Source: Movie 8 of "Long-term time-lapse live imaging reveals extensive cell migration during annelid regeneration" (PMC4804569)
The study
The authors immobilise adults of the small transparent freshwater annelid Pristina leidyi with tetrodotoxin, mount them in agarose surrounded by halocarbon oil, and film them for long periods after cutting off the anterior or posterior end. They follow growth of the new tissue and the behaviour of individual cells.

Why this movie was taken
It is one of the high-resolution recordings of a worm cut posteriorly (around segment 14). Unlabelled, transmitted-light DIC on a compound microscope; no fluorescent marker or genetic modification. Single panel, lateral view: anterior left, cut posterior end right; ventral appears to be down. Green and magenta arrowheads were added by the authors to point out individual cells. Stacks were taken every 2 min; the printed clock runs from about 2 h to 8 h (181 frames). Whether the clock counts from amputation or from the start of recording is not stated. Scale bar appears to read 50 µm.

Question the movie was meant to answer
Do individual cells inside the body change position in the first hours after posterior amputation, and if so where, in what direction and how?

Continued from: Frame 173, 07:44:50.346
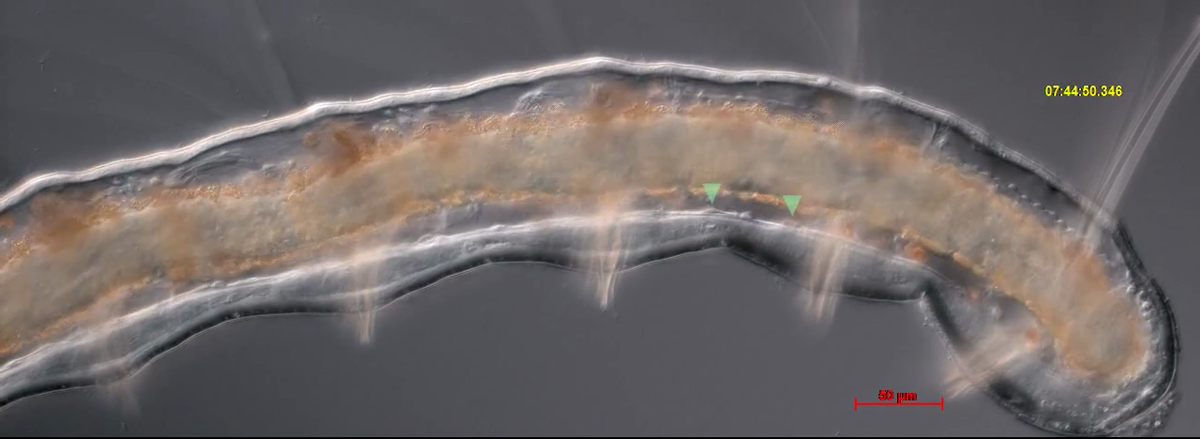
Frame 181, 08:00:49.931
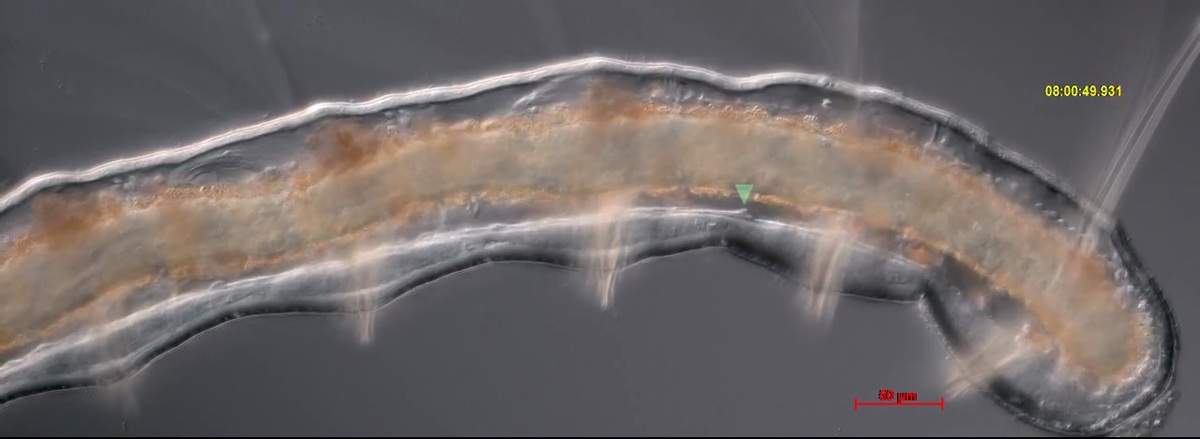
Cells continue to relocate one after another along the nerve cord toward the cut, in fast bursts separated by rests. The trailing cell covers about 17 µm between 07:46 and 07:50 (near 4.5 µm/min) and runs up against the unmarked resting cell, where it almost stalls; from then on the two profiles cannot be told apart. The front cell barely moves before its marker disappears by 07:52.

Another cell, marked by 07:50 about 40 µm behind the stalled one, gains some 10 µm by 07:52, slows, then covers about 20 µm by 07:58 (near 5 µm/min). It stops about 9 µm short of its neighbour; the single marker at 08:00 fits this cell best. Low, elongated profiles beneath the markers hug the dorsal surface of the nerve cord, supporting crawling over carriage in fluid. Repeated halts at the same short stretch suggest a local obstacle or preferred attachment there, possibly near a segment boundary.

Many cells have moved rearward within six hours, but no tracked cell is seen entering the stump, which still shows no blastema. Wound recruitment therefore remains likely but unproven, as does neoblast identity. A dent in the dorsal body wall at 08:00 may be a local muscle twitch.

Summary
The stump is a sealed body-wall tube in which cells use the dorsal surface of the ventral nerve cord, beneath the gut, as a route along the body; the authors call them neoblast-like slider cells. From 02:00 to about 05:00, marked cells travel both ways. One moves headward about 50 µm by 03:46 (near 0.5 µm/min), while two head-side cells advance about 30 µm by 03:46 and about 40 µm by 05:02 toward the wound. From about 04:52 the headward traveller reverses, and the same cell, followed through a gap in its marking, then moves rearward.

From 05:30 all marked traffic runs toward the cut, in bouts separated by rests. Bouts reach about 1 µm/min by 06:34, 1.8 by 06:56, and 4-6 between 07:08 and 08:00, as cells follow, catch and halt beside one another at the same short stretch of cord. Unequal speeds and separate starts beside fixed chaetae fit active crawling, although slight fluid or gut effects may have contributed around 05:00. The rear gut swings briefly and repeatedly, probably through muscle activity. No tracked cell enters the stump, and no blastema is evident by 08:00.

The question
The movie answers partly. Individual cells clearly change position, mainly along the nerve cord under the gut, one to several segments ahead of the wound. Frames from 02:00 to 03:54 show opposing directions; those from 05:30 to 08:00 show rearward travel, fastest at 07:08-07:22 and 07:46-07:58. The mode is intermittent, and low, elongated profiles on the cord support crawling, but protrusions and adhesion are not resolved. Cell identity, guidance by the wound and arrival at the stump remain unproven. Markers were chosen by the authors and often vanish, so fates and the true balance of directions are unknown. This movie has no uncut worm. In the study's separate tracking plots, sliders make up most recorded positions in a posteriorly cut worm (roughly 380 of 460) but few in an uncut one (roughly 40 of 410, with short tracks), which suggests that injury mobilises them, though only one plotted worm of each kind was compared.

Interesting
1. Marked travel becomes rearward only, and its bouts grow roughly tenfold faster, with one cell seen to reverse. A wound cue may strengthen, or more motile cells may join. The trend is moderately clear, but its cause is uncertain and marker selection could bias it. Test by tracking all cells in several cut and uncut worms, with lineage or neoblast markers.

2. The rear gut swings and recovers within minutes despite tetrodotoxin (03:46, 05:02-05:08, 06:24-06:26). Gut muscle may be driven by calcium channels or intrinsic pacemaking. The movement is certain, muscle origin only probable. Test with calcium imaging and calcium-channel blockers.

3. Loose bodies in the ventral coelom move independently of the marked cells. One runs about 25 µm rearward at 04:26-04:32, while a pigmented body first distinct under the gut's end at 05:04 seems to creep some 40 µm headward by 06:56, then shows a knobbly pale rim and shifts back rearward by 07:28. Chloragogen-like cells may be shed and met by coelomocytes, supplying nutrients or clearing debris. I have low confidence in that identity, because focus changes could explain the appearances. Test with chloragogen and phagocyte labels, deeper stacks and uncut controls.

